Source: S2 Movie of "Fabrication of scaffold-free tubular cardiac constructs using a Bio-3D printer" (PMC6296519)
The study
The authors mix human iPSC-derived cardiomyocytes (iCells), human umbilical vein endothelial cells and normal human dermal fibroblasts (50:25:25) into spheroids, print these onto a needle array to make a tube without any scaffold, and examine the tissue's structure and contraction.

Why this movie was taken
It belongs to the electrical stimulation test. After 14 days of culture from printing (7 on the needle array, 7 on a plastic catheter), a construct is placed in a dish chamber between two platinum electrodes. The stated stimulation is bipolar pulses of 20 V at 2 Hz, each lasting 10 ms. This is a single view in ordinary colour light; there is no fluorescent marker, and colours report no molecule. A printed label reads "No stimulation" in the first frame; the last frame has no label. When the stimulation is switched on or off, the playback speed and the scale are not stated; no clock or scale bar is visible in the two frames checked. Many frames in the file are repeats.

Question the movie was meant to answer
Does electrical stimulation affect the movement of the construct, and if so how?

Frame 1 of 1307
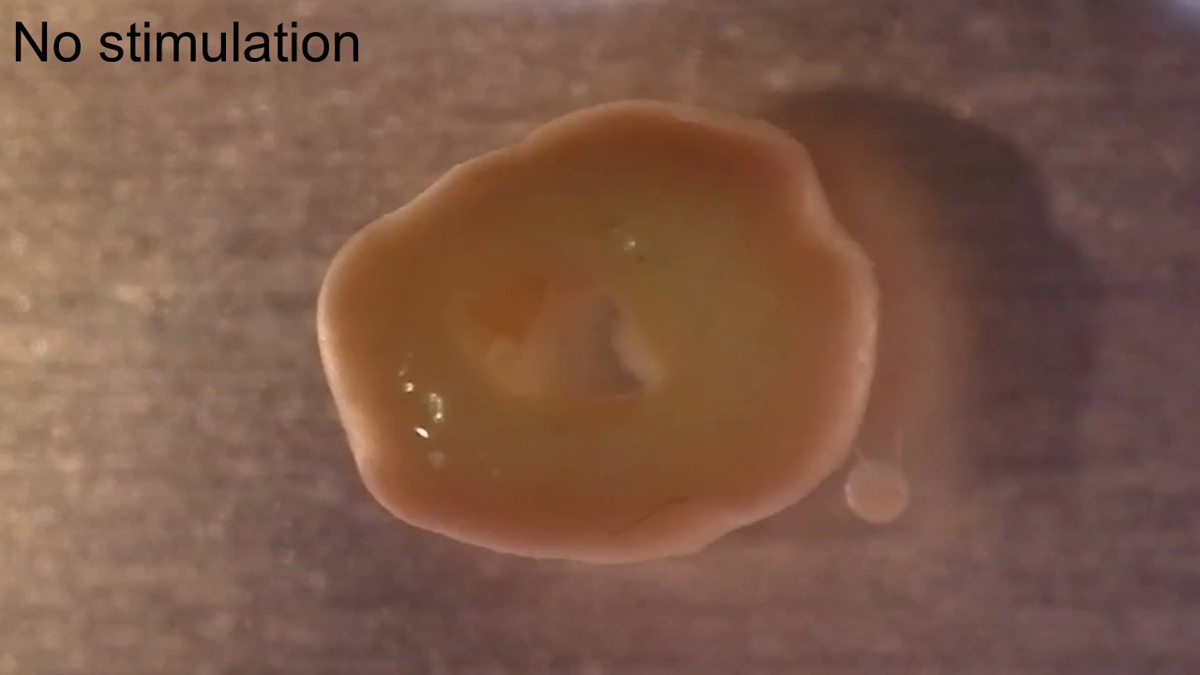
The construct is a small piece of engineered heart muscle, apparently viewed end-on: a thick wall of fused spheroids surrounds a narrow, irregular central opening, probably the lumen left by the catheter. Its outer contour is continuous and gently lobed with no separate spheroids in the wall, so after 14 days the cells have merged into one tissue. A small ball lying beside it, seemingly tethered by fine strands, may be a spheroid or fragment that did not join.

Half of the cells put in were iPSC-derived cardiomyocytes, which supply the force. In such cells generally, an action potential admits calcium, the sarcoplasmic reticulum releases more, and sarcomeres shorten; gap junctions pass the excitation on. Immature cardiomyocytes often fire spontaneously, so the tissue may beat unpaced. Fibroblasts probably supply matrix that carries the force, while endothelial cells may support the muscle; neither drives the beat.

The experiment asks whether field pulses at 2 Hz can depolarise enough cardiomyocytes to impose their rhythm, or alter the movement in some other way. At present the label says the tissue is unstimulated, so any beating now would be its own. One frame cannot show whether it is contracting or relaxed; this outline is simply the reference for later movement.

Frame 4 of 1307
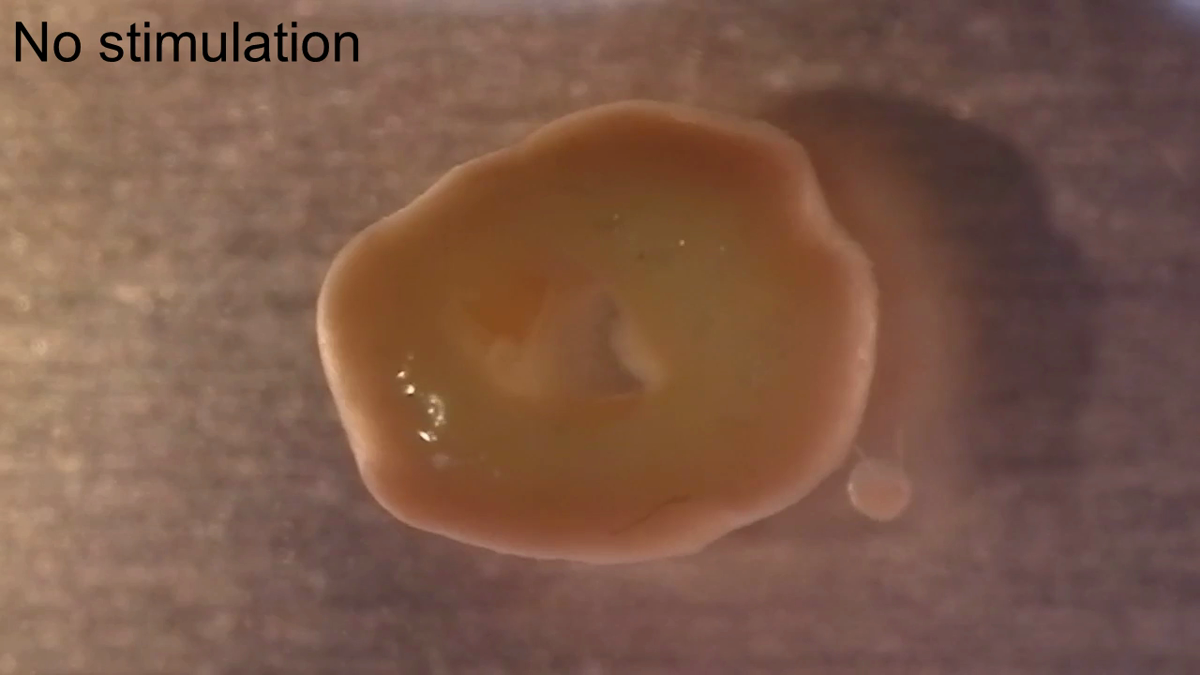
The unpaced tissue starts to move as a whole, most simply because some cardiomyocytes are now shortening on their own rhythm. The pale patch on the wall away from the ball slides toward the lumen, the wall across the opening edges inward, and the wall nearest the ball slides along its own circumference. These sectors turn the same way round the ring, so the construct is beginning to twist slightly rather than squeeze shut, and the ball swings outward by about half a percent of the construct's width.

Drifting medium fits poorly, because the dish floor stays still while separate parts of the wall move in different directions. A twist would follow if contracting and stiff regions are unevenly spread round the ring, as is likely with poorly aligned myocytes diluted by fibroblasts and endothelial cells; much of their force would then strain neighbouring tissue. The ball is probably pulled by its strands. Only return of the wall and repetition would establish a spontaneous beat, and two frames cannot give its rate.

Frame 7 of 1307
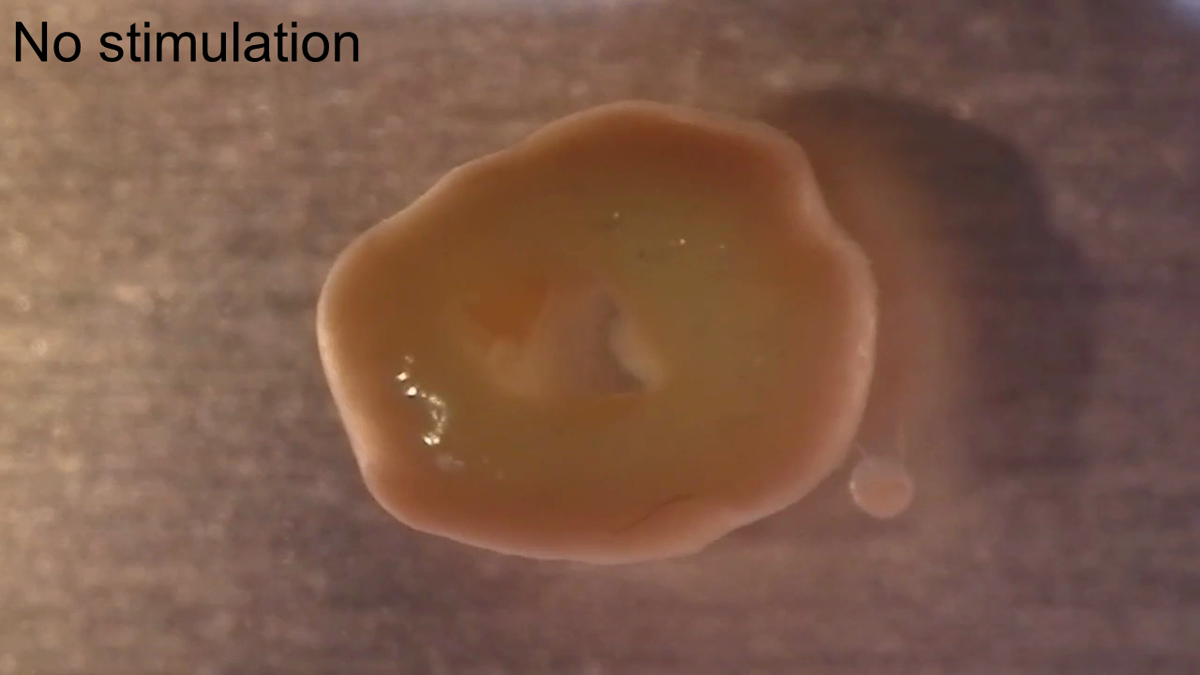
The unpaced tissue is contracting quickly now: in three frames the displacement of the wall roughly doubles and does not yet reverse. The pale patch on the wall away from the ball has slid about one and a half percent of the construct's width toward the lumen, the reflections there join into a longer curve, and the wall across the opening moves inward while its glint stays lost. The ball has swung outward by a little over one percent of the width.

The motion still turns one way round the whole ring, with the dish floor at rest, so this is the rising phase of a weak but coordinated contraction rather than flow or drift. In heart muscle generally, calcium released through the sarcoplasmic reticulum lets many sarcomeres shorten within a fraction of a second, and gap junctions bring distant cells in nearly together; movement of all sectors within a few frames fits that. The outer contour and opening barely narrow because the deformation is mainly a small twist. A relaxation, with every sector returning, would complete the evidence for a beat.

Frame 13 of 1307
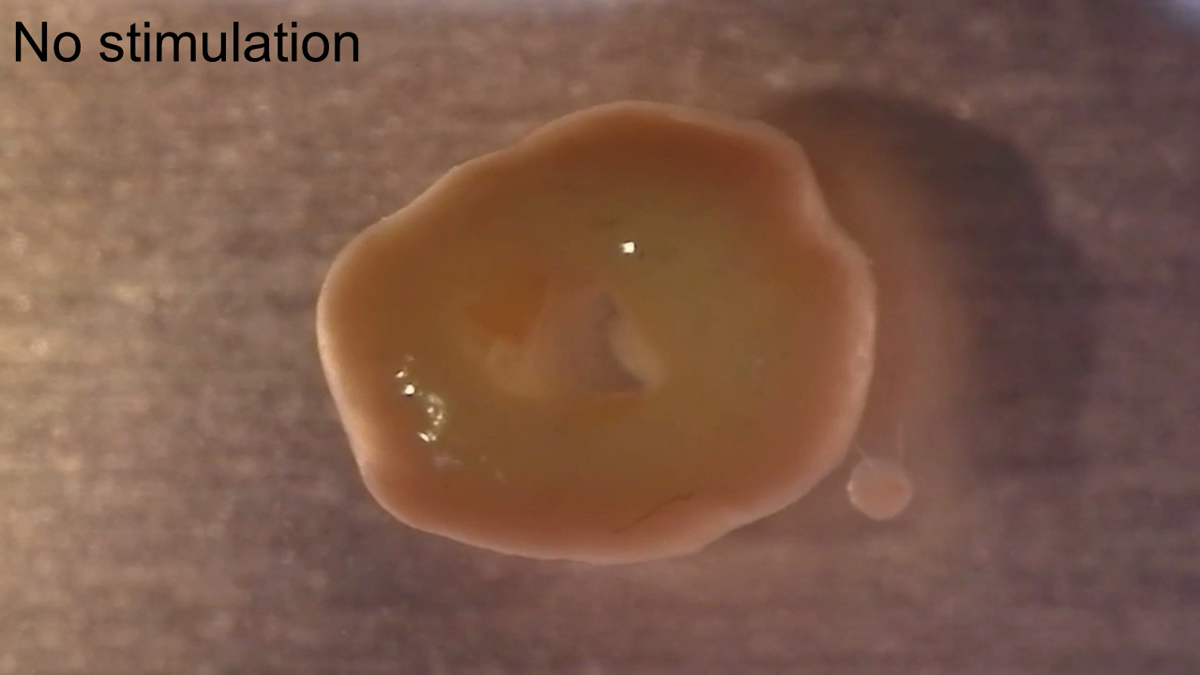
The unpaced tissue passes the peak of its contraction and begins to relax. The wall reaches its greatest displacement about three frames into the interval, then reverses: by the end the pale patch has given back about half of its slide and the ball about a third of its outward swing. As calcium is pumped back into the sarcoplasmic reticulum or out of the cell, cross-bridges detach and the strained matrix recoils, which would produce this return.

All round the ring the tissue has moved out together, and much of it is now moving back. The wall across the opening is returning too, and its bright glint reappears as the surface tilts toward its resting slope. The wall nearest the ball lags, still close to its greatest displacement, so relaxation is not uniform; local differences in muscle content or stiffness could explain that. Outward movement followed by a fast return, with the dish floor still, makes a spontaneous twitch much the best reading. One cycle cannot show whether it recurs.

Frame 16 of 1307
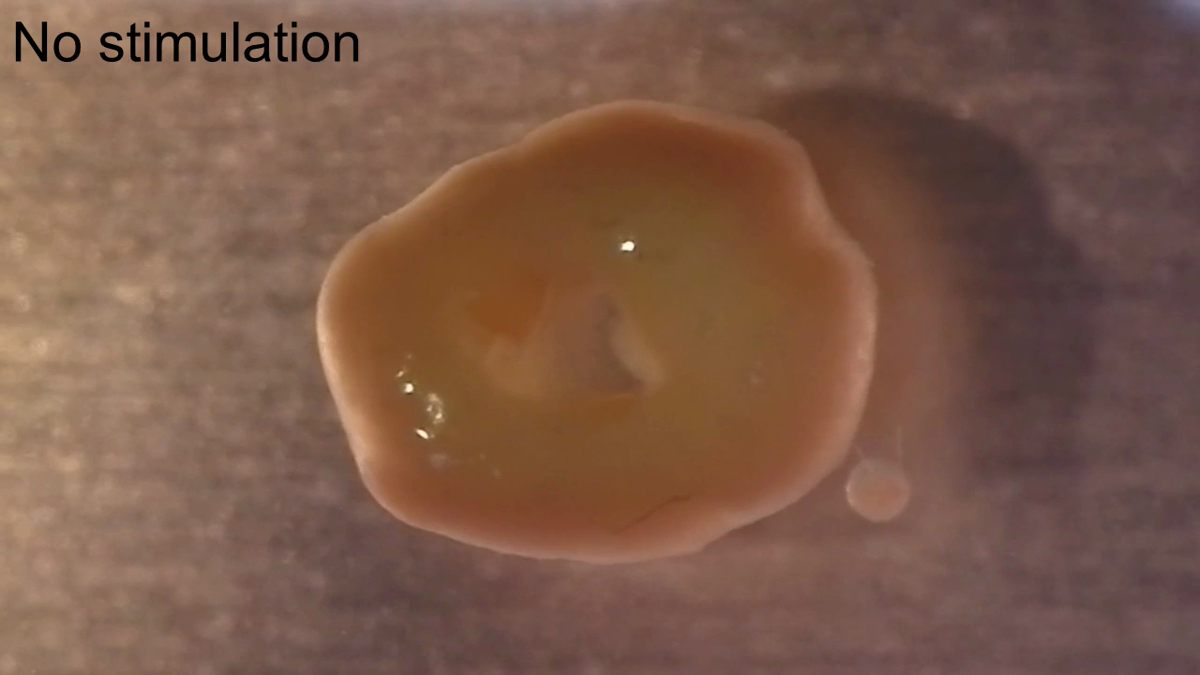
The unpaced tissue is in the later part of relaxation, still moving fast. The ball has now returned through about seven tenths of its swing and the pale patch through about four fifths of its slide, both well beyond frame-to-frame variation. Falling cytosolic calcium and elastic recoil of the matrix probably share this work, since the myocytes cannot actively push the wall back.

Relaxation is uneven round the ring. The wall across the opening has nearly reached its resting place, whereas the wall nearest the ball keeps about half of its displacement. Late-activated muscle, more muscle, or stiffer surroundings could each delay that sector, and the movement alone cannot separate them. The far wall's glint stays bright because its surface is again near the resting slope. Contraction and most of recovery have so far taken about fifteen frames, as one twitch; a quiet period, with pacemaker-like cells slowly depolarising, would be expected next but has not yet been seen.

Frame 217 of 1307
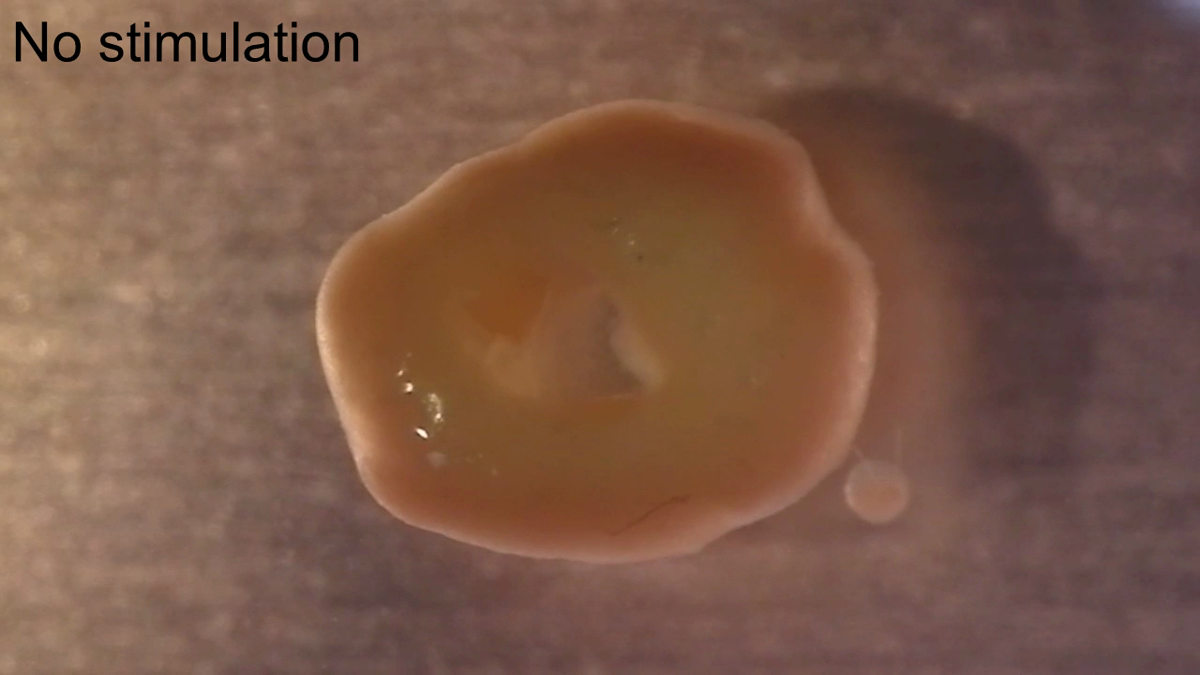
The construct beats spontaneously and fairly regularly without pacing. The first twitch finishes a few frames into this interval, four complete twitches follow about 41 to 45 frames apart, and another is just starting now. Each lasts about twenty frames and is followed by a similar rest in which both walls, the pale patch and the ball stay almost still. Recurrent motion of this kind, with the dish floor at rest, is muscle activity; pacemaker-like cardiomyocytes probably reach threshold and recruit their neighbours through gap junctions.

Every twitch has the same form: the ring twists by roughly one degree and shortens by less than one percent, then returns. The movement is small, probably because myocytes are poorly aligned and matrix absorbs much of their force.

At this moment the far wall's glint has vanished although most of the ring has moved by less than a tenth of a beat. The glint is simply very sensitive to surface slope, so it marks the start of a beat but not its strength. That wall is slightly ahead of the others, which hints that excitation may start nearer to it.

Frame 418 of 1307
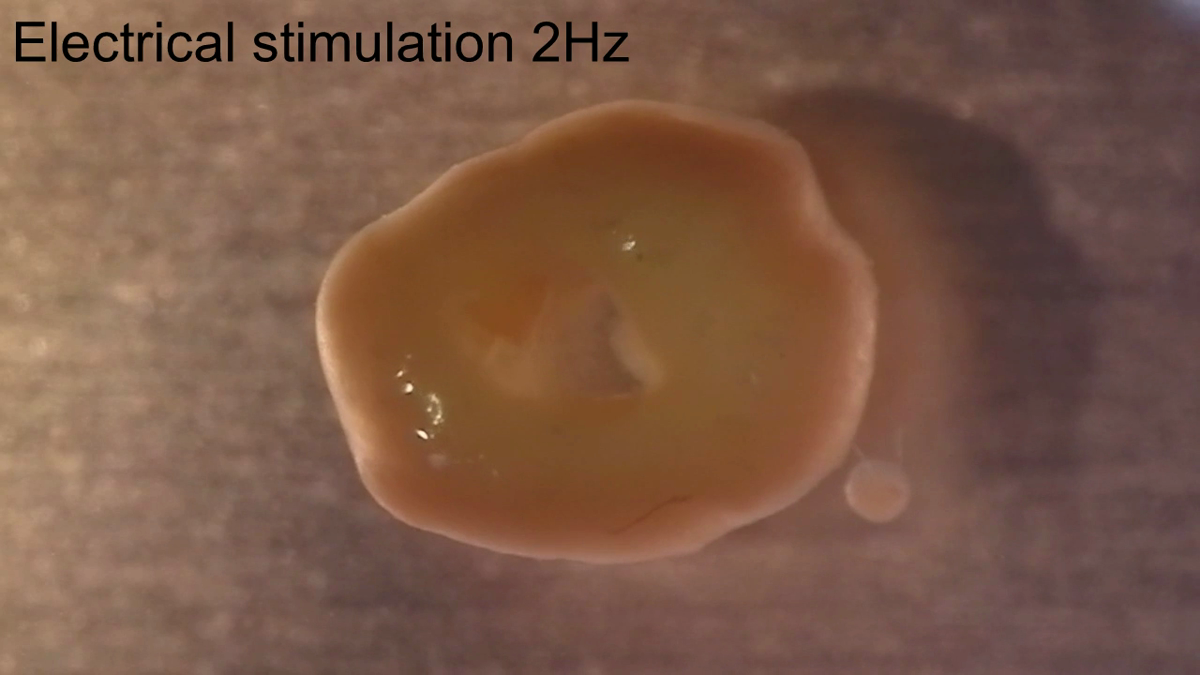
The construct changes from its own slow rhythm to a fast one as the 2 Hz field comes on. Two more spontaneous twitches occur about 41 frames apart; the stimulation label appears near frame 302, and beats then follow every fifteen frames or so. The beat at the switch falls when a spontaneous one was due, so its origin is ambiguous, but the immediate near-threefold rise in rate makes capture by the pulses much the best explanation. Field pulses probably depolarise cardiomyocytes before their own pacemaking reaches threshold, with gap junctions recruiting any that are missed.

The faster rhythm changes the movement too. The unpaced twitch needed about twenty frames to finish, so each new beat now starts before the wall has recovered: the ring keeps an eighth to a third of its earlier displacement between beats, depending on the place. The second fast beat moves the wall only about half as far as an unpaced one, and later beats regain part of that. Unfinished calcium removal and limited sarcoplasmic reticulum release after a short interval could explain both, though slow matrix recoil may contribute. The outer contour changes little, as before.

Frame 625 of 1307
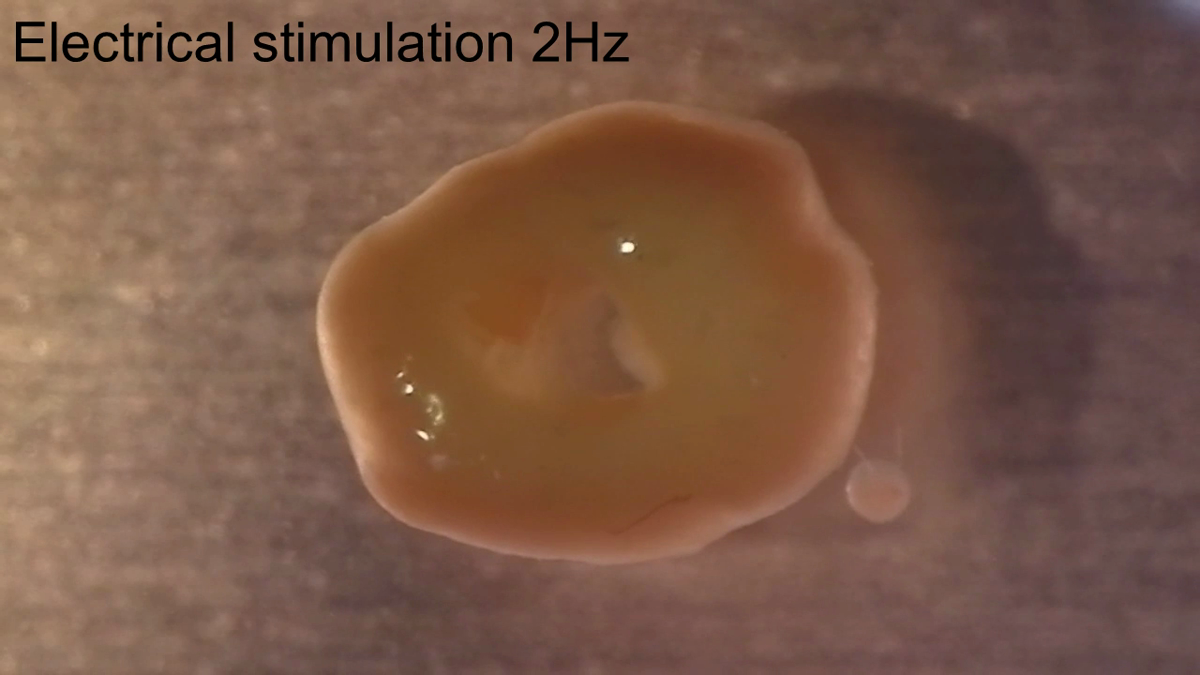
The paced construct keeps a steady 15-frame rhythm, with fourteen beats in this interval and no missed one. More than three hundred frames into stimulation, the twitch has settled: its excursion is about two thirds to three quarters of an unpaced beat, while its peak position lies only modestly below. The difference arises mainly because the ring does not return to rest. It still holds an eighth to a third of the unpaced displacement when the next beat begins, so some calcium probably remains bound to the filaments, or the matrix has not finished recoiling.

The pale patch slides toward the lumen, the ball swings out and the far wall's glint is lost and regained in each cycle, so the whole ring still takes part. Neither the residual displacement nor the peak grows or fades appreciably over these beats: this is a stable partly relaxed state, not progressive contracture or fatigue.

In engineered tissue from human embryonic stem cells, force also falls as pacing rises beyond 1.5 Hz (PMC5603111). A similar limit is possible here, but displacement is not force. The measured period equals 2 Hz if the movie runs in real time at thirty frames per second, so one beat per pulse is likely.

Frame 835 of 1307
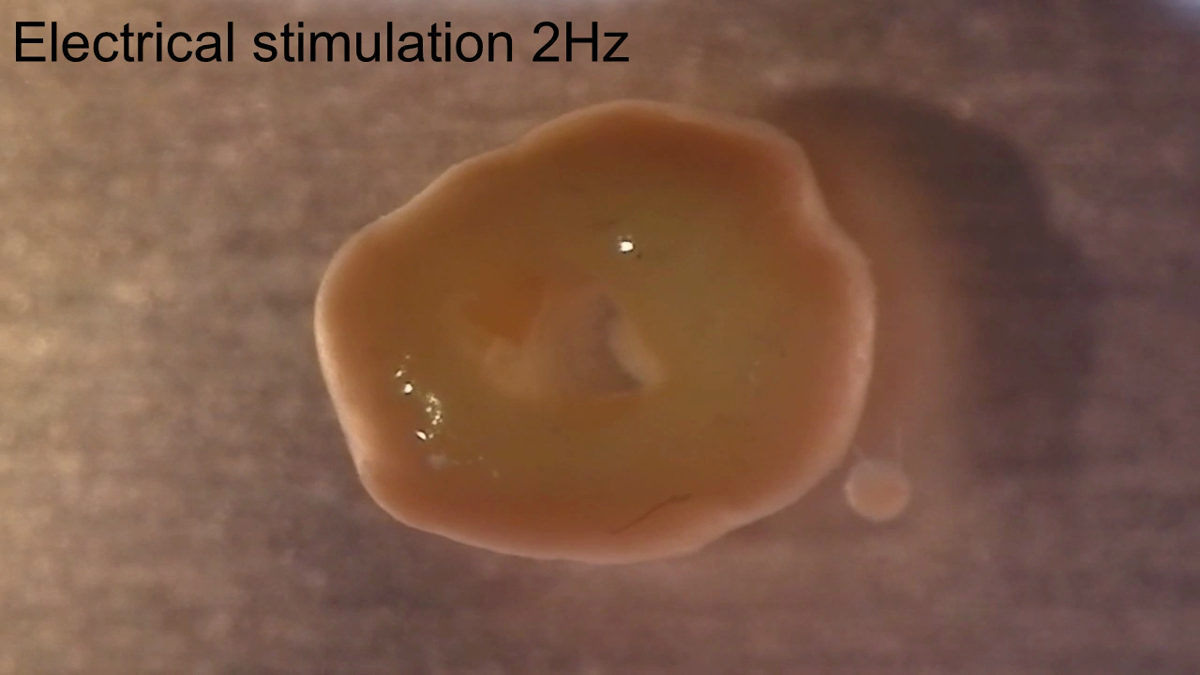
The paced construct holds the same rhythm and the same partly relaxed state. Another fourteen beats follow at 15-frame intervals, none missed, with peak displacement and excursion essentially unchanged from the previous interval. There is therefore no visible fatigue, slowing or gain in strength, and no further rise of the residual displacement between beats.

The wall is never fully at rest, however. Each twitch still leaves an eighth to a third of the unpaced displacement when the next begins, because a complete contraction and recovery takes longer than the interval between pulses. Stable residual shortening suggests that calcium entry and removal have come into balance at this rate, although viscoelastic recoil of the matrix could give the same plateau.

The far wall's glint is lost and returns in each cycle, and the opposite wall's reflections thicken and separate again. An unbroken rhythm nearly three times faster than the spontaneous one fits pulses that repeatedly pre-empt the tissue's own pacemaking. A brief sideways shift late in the first half is shared with the dish floor and is not contraction.

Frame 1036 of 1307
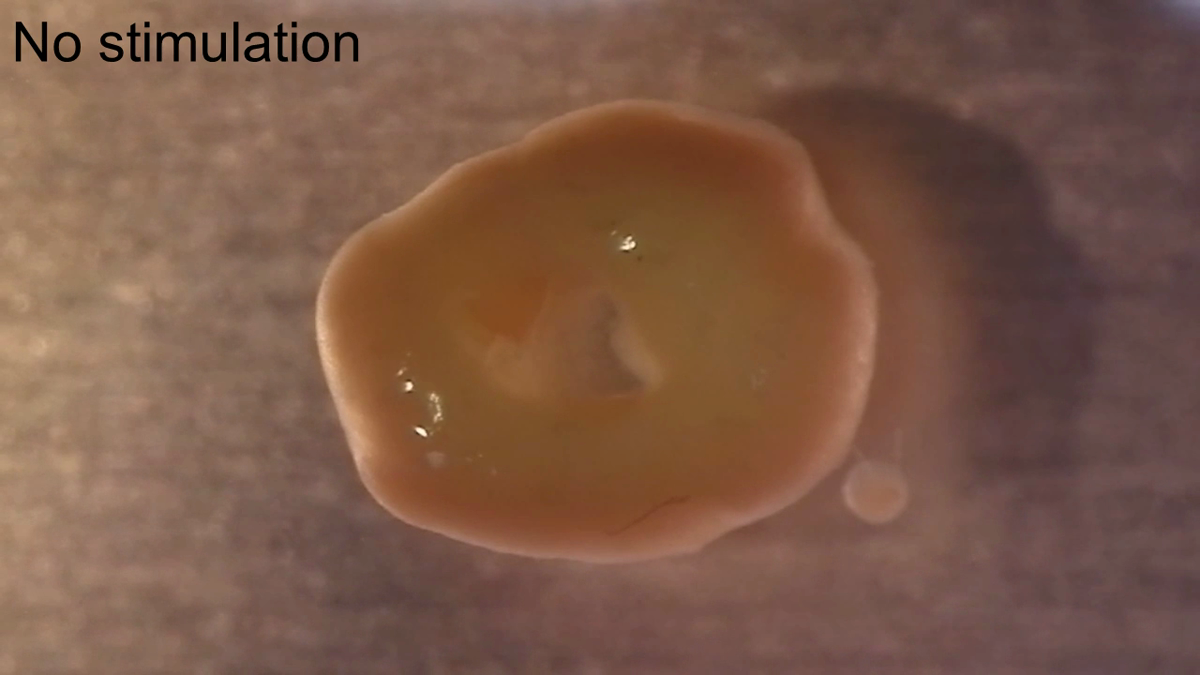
The construct stops its fast rhythm when the field goes off and falls silent. Five more paced beats occur, the last as the label returns to "No stimulation" near frame 900; no twitch follows in the remaining 135 or so frames. Loss of the rhythm at switch-off strongly supports the pulses as its cause.

The silence is already more than three times the interval between spontaneous beats before stimulation. Overdrive suppression would fit: in other cardiac tissue, rapid firing raises intracellular sodium, and the stimulated sodium pump carries a net outward current that delays spontaneous depolarisation (PMC8178324, PMC4332283). Nothing here reports sodium or voltage, so the mechanism is a guess; other ionic after-effects of pacing are possible.

The ring also relaxes further than it could between paced beats. Most of the residual displacement goes within about twenty frames of the last twitch, and the walls creep slightly for some eighty more. The quick part looks like a twitch finally allowed to finish; the slow creep could be falling resting tension or viscoelastic recoil. No contracture is left.

